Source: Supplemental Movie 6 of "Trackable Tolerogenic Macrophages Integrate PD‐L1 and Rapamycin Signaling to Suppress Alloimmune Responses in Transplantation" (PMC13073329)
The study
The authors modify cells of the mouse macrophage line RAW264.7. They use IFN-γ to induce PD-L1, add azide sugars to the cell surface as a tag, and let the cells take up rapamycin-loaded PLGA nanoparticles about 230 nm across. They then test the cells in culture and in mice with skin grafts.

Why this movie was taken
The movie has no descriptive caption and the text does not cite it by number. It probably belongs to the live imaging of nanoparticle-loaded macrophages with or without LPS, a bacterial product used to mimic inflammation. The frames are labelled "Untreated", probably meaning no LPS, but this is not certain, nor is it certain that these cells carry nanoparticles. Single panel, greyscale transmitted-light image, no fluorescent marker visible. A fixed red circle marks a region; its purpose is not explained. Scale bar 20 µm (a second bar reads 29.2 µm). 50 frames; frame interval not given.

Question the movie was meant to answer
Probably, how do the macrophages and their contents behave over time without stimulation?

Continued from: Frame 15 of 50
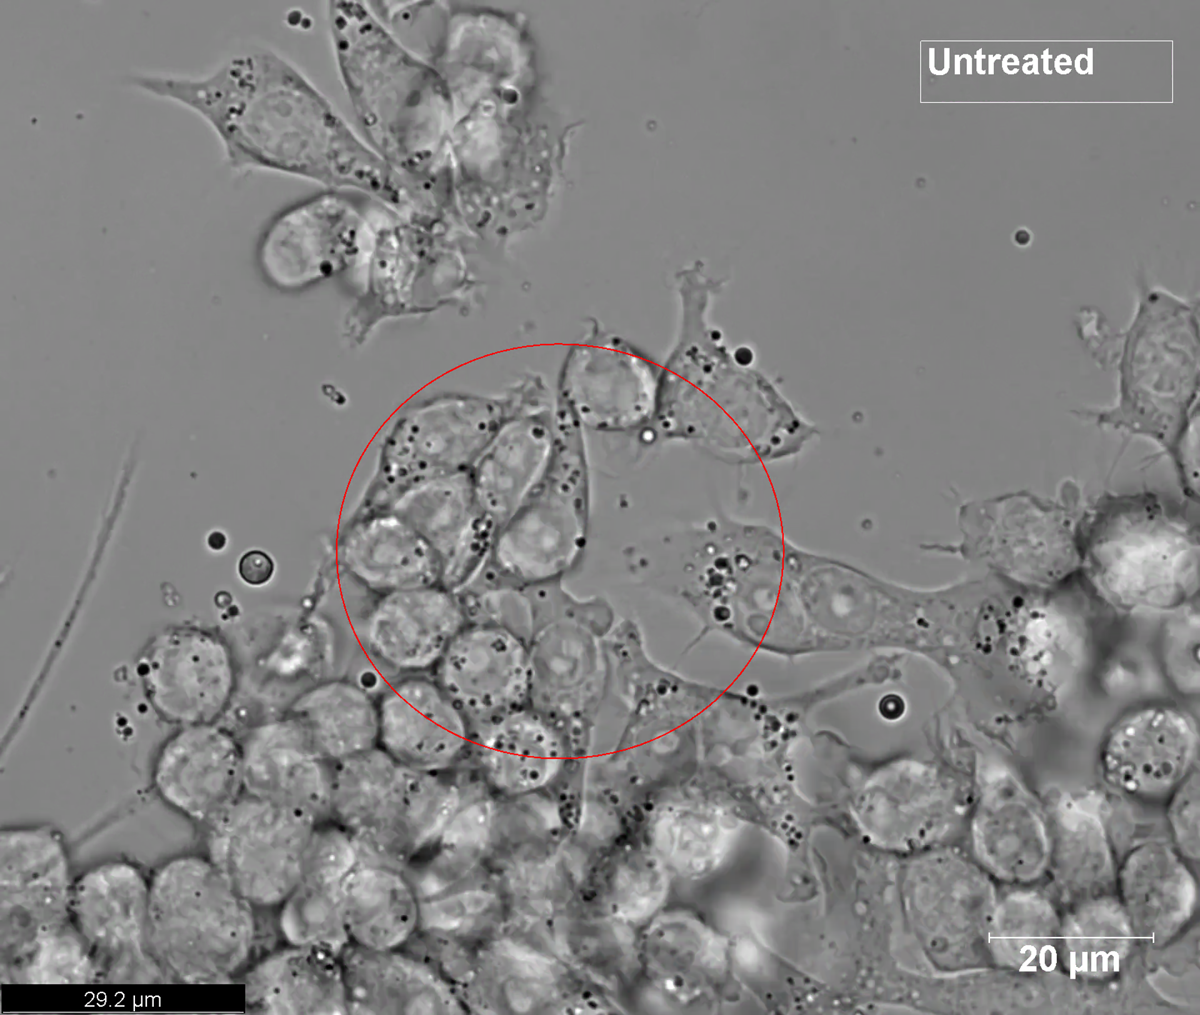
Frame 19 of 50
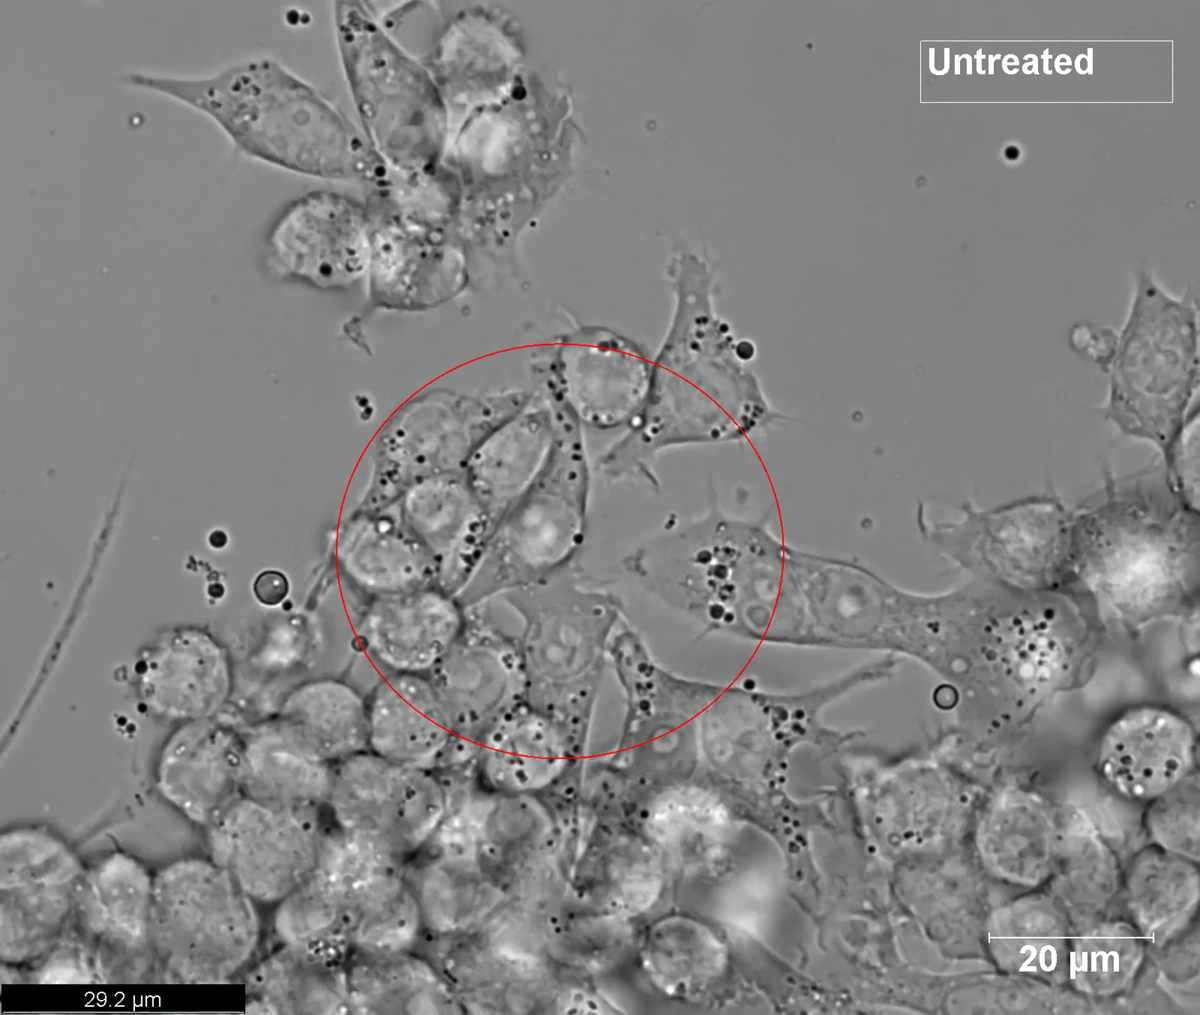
The macrophages continue local protrusion and retraction, and the two-nucleus body now meets a free sphere. The sphere holds its place at first, then moves about 7 µm to the far foot's margin and stays there for the last two frames. It also turns from dark to ring-like, so it has changed height. It may have stuck to surface receptors or simply drifted against the edge; no phagocytic cup is visible, and contact is not uptake. The foot's granules tighten around its thickened centre with no visible discharge.

Of the two cells beside that foot, the one that had domed stays thick, while its ruffled neighbour first rounds up, then re-spreads late into a fan with a hooked filopodium. Adjacent cells are again doing opposite things. The teardrop below the foot rounds up. The cell at the circle's upper rim extends a new ragged foot inward as its outer corner withdraws.

In the isolated group, the mound-shaped cell contracts into a smooth dome, leaving the branched scrap apparently joined to it by a thin strand. This favours a tethered retraction fibre or foot over settled debris.

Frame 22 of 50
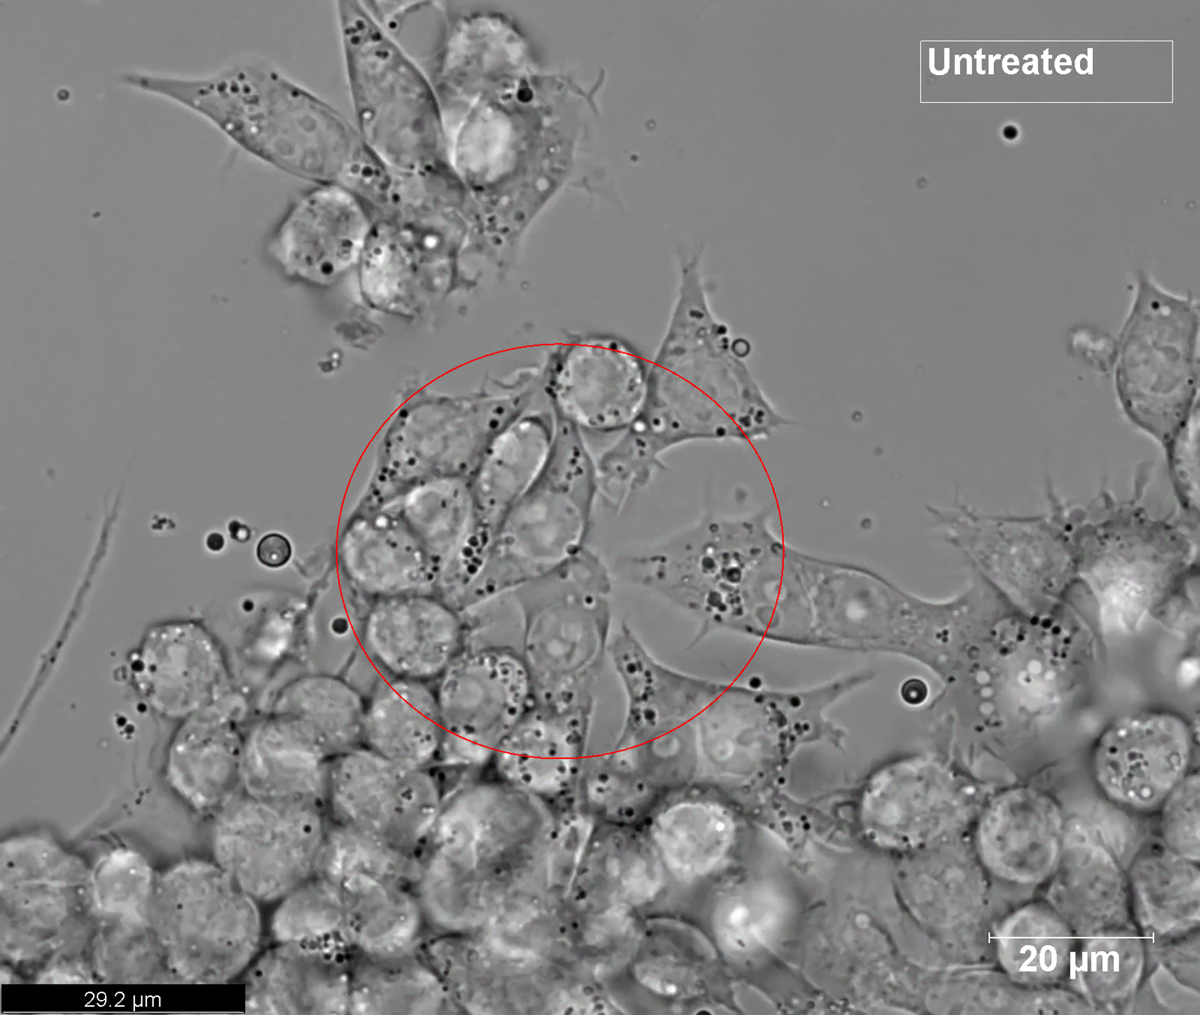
The two-nucleus body is rearranging the contents of its far foot. Its dark granules, first scattered around the thickened centre, move within one or two frames to the margin facing the fan-shaped cell and line up there, while pale vacuoles become clearer along the opposite side. Microtubule transport or a shift of the surrounding cytoplasm could carry them. A height change may also help expose the vacuoles. The granules remain inside, with no visible discharge.

The sphere beside this foot backs away about 4 µm, and the one at the cluster's junction also moves outward by about 3 µm. Neither contact lasted, which weakens surface binding and favours drift.

The fan cell replaces its hooked filopodium with a bristle of shorter ones, and its domed neighbour sprouts spikes toward open substrate. Just below, two ruffled cells become more sharply rounded. Inside the circle, a flattened cell at the lower edge domes up, its granules now ringing its rim. Probing and contraction thus still vary cell by cell.

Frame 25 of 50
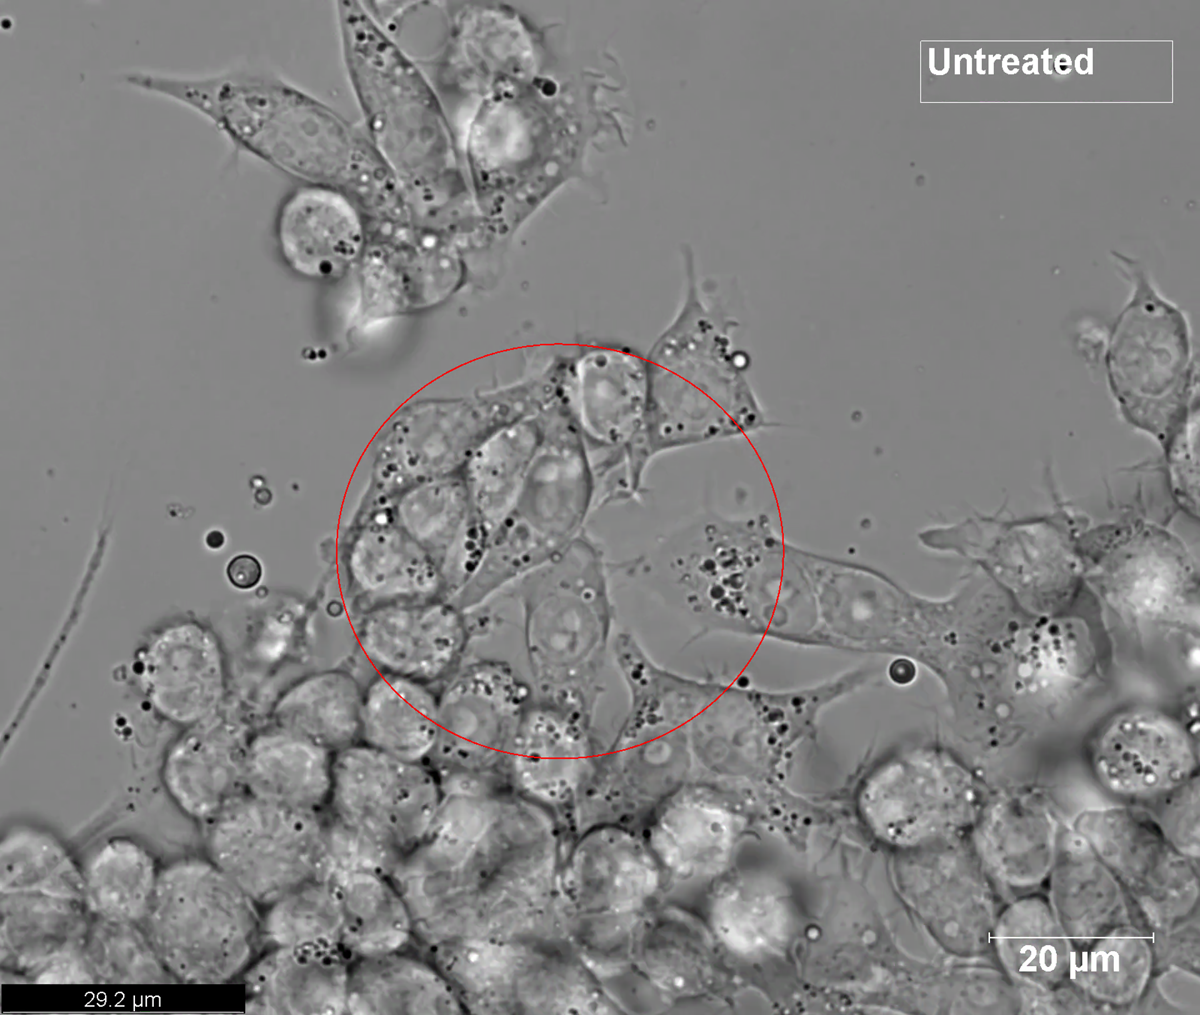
The macrophages keep exchanging spread edges for rounded ones, and one bound sphere is lost from view. It had sat in the notch between the round cell at the circle's top rim and its outer neighbour since frame 1, then disappears between frames 22 and 23 as that neighbour's ragged foot moves beneath. In the fluorescence recording (Movie 5) its spot becomes a dimmer haze holding about the same total signal, so the material was probably carried up or over the round cell. Uptake is possible but not shown.

At the two-nucleus body's far foot, the granules that had lined up at one margin spread back over the thickened centre by frame 25, while a thin sheet appears along the outer side. This reversal makes lasting directed transport less likely. At the opposite end, a tapered tip becomes a broad, faint veil with granules packed behind it, probably because branched actin excludes large organelles.

In the isolated group, a bright, out-of-focus dome bulges over the place of the branched scrap from frame 23. The scrap was therefore probably the foot of this raised cell, now drawn up or hidden. Its neighbour smooths into a sphere. The fan cell rounds its body and regrows a single finger-like process. The sphere outside the upper rim stays at its cell's margin without engulfment.

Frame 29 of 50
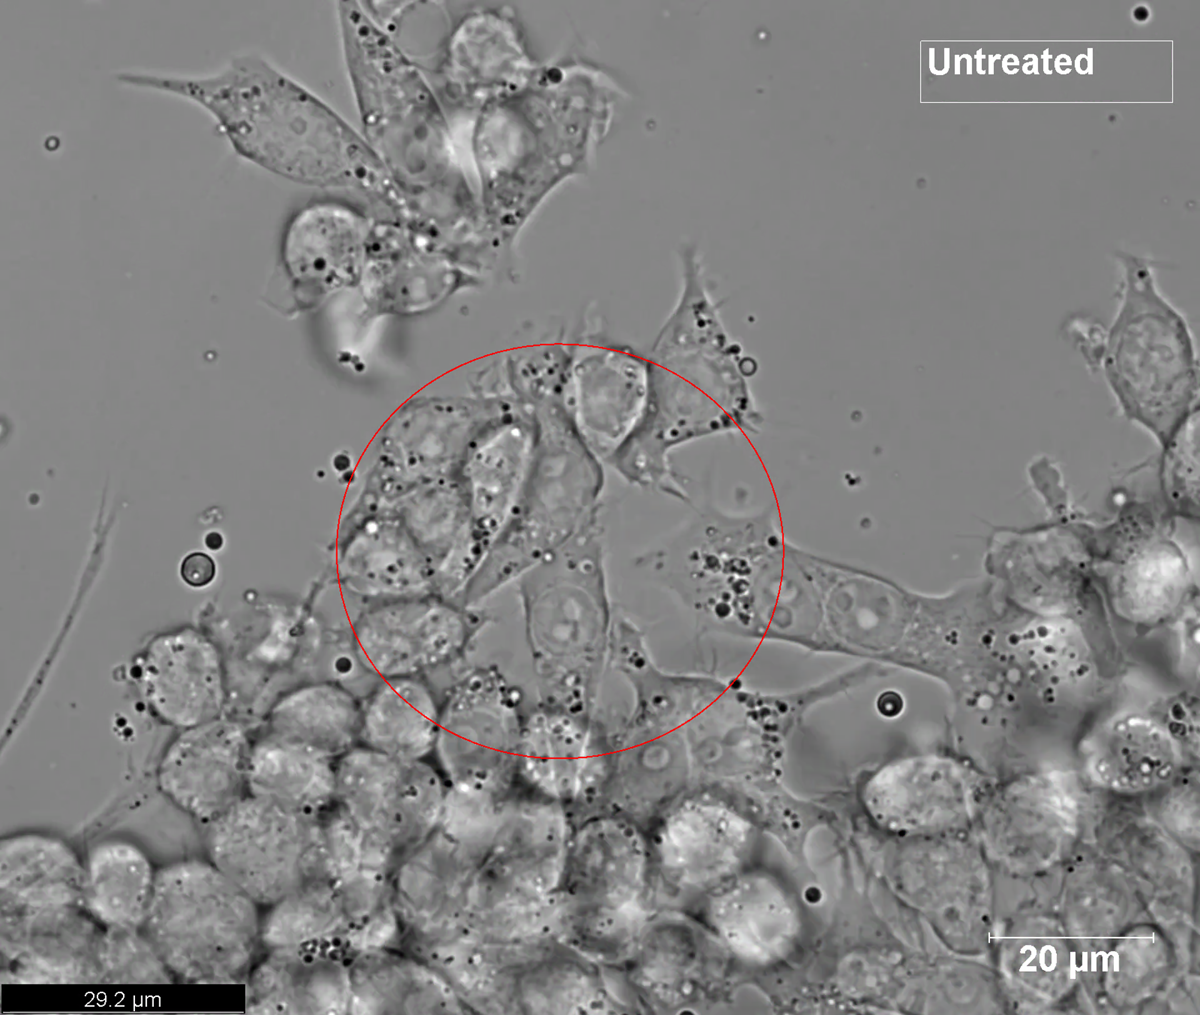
The macrophages keep relocating their protrusions without committing to a direction. The fan cell first flattens its finger-like process into a broad, filopodia-fringed point, then draws it in almost completely. Meanwhile a thin spike on its open side thickens into a knobbed, club-shaped process. Actin growth has probably switched to a new site while contraction clears the old one. In the isolated group, the smooth sphere regains a pointed foot by the end, so its rounding was temporary too.

The two-nucleus body loosens the granules at its far foot: an arc over the thickened centre scatters along the foot, mostly late, with pale vacuoles still beside it. Local flattening could spread them, as could short microtubule runs, but I see no discharge. At its blunt end, the granules gather more tightly as the veil narrows.

The sphere outside the circle's upper rim stays at its cell's margin, strengthening the case for surface binding. The sphere near the far foot returns to within about 0.5 µm of the spot where it rested in frames 8–16, so something on the substrate there, perhaps a sticky patch or thin process, may hold it. A pair of spheres also reaches the cluster's outer edge but slides about 6 µm along it by the end, so it is not firmly bound. Neither contact shows engulfment.

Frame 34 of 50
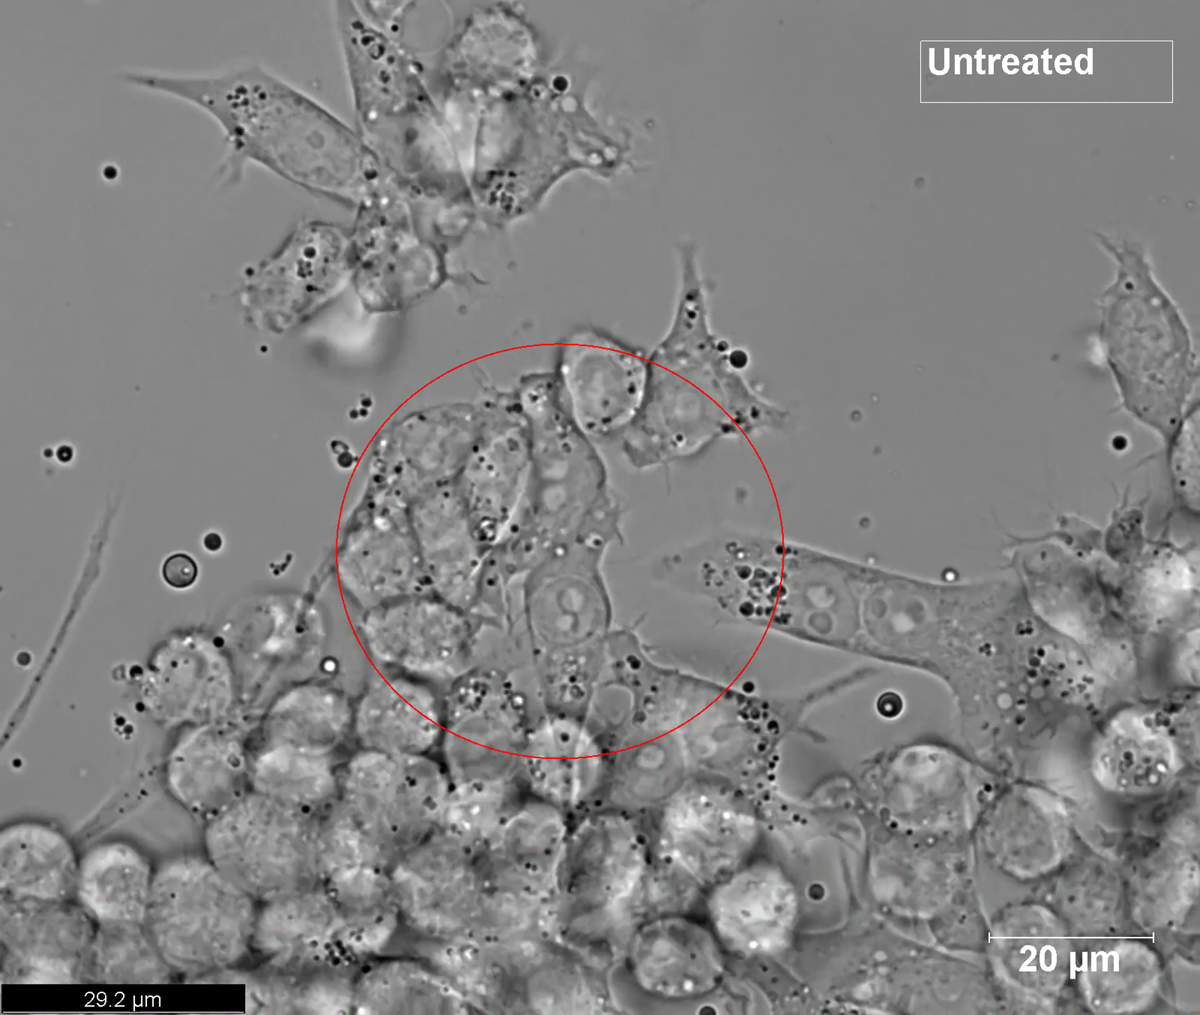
The two-nucleus body speeds up along its own axis. Both nuclei move about 4 µm toward the far foot in small, steady steps, roughly three times faster per frame than their earlier creep, while the granule-packed blunt end narrows and its contents crowd after them. Actomyosin contraction at this end probably pushes the cytoplasm forward, making it a temporary rear. The nuclei's shared motion would suit one binucleate cell, but a thin line crosses the body between them, so two tightly apposed cells moving in tandem remain as likely. The far foot's granules gather into a looser group beside the vacuoles, with no visible discharge.

The fan cell withdraws its club-shaped process within two frames and shows an angular edge with filopodia, so that new site was also abandoned. By the end its body lies partly across the foot's thickened centre, which may press the granules aside. In the isolated group, the domed cell flattens abruptly midway into a lobed, ragged sheet, exposing clustered granules. Its neighbour first extends a spike, which broadens into a lobe. Below the far foot, a domed cell spreads thin ruffles late.

The sphere outside the circle's upper rim stays by its cell, still consistent with binding but without engulfment.

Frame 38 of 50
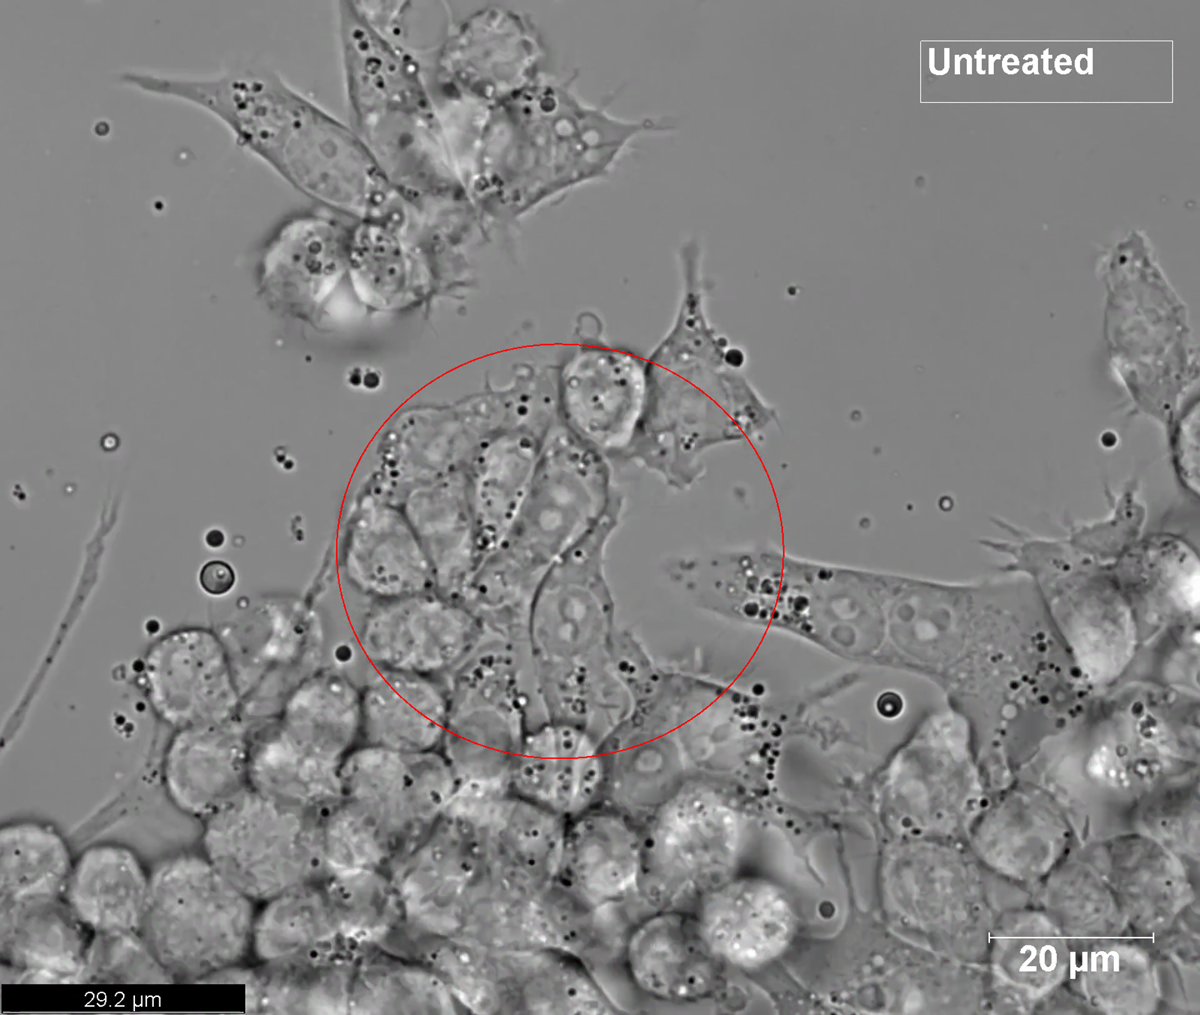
The two-nucleus body is still advancing along its axis, so the polarity noted earlier has persisted. Both nuclei shift about 3 µm toward the far foot, keeping their spacing, while the granule-packed rear follows and tapers to a narrow tip. This looks like a trailing tail being pulled in, probably by myosin contraction against lingering adhesions. At the foot, granules first align in a column, then regroup beside the persistent vacuole, and a few lie in a narrow process between the cells below. No discharge is visible.

The domed cell below first raises a small knob, which widens into a blunt lobe pressing toward the body's edge. Its smooth outline suggests a pressure-driven bulge more than a thin actin sheet. The fan cell's main mass smooths as long filopodia reach over open substrate; a free sphere nears one tip but then moves off.

In the isolated group, the ragged sheet gathers into a dome, while a cell above extends a long point. The sphere outside the circle's upper rim stays beside its cell, without engulfment.

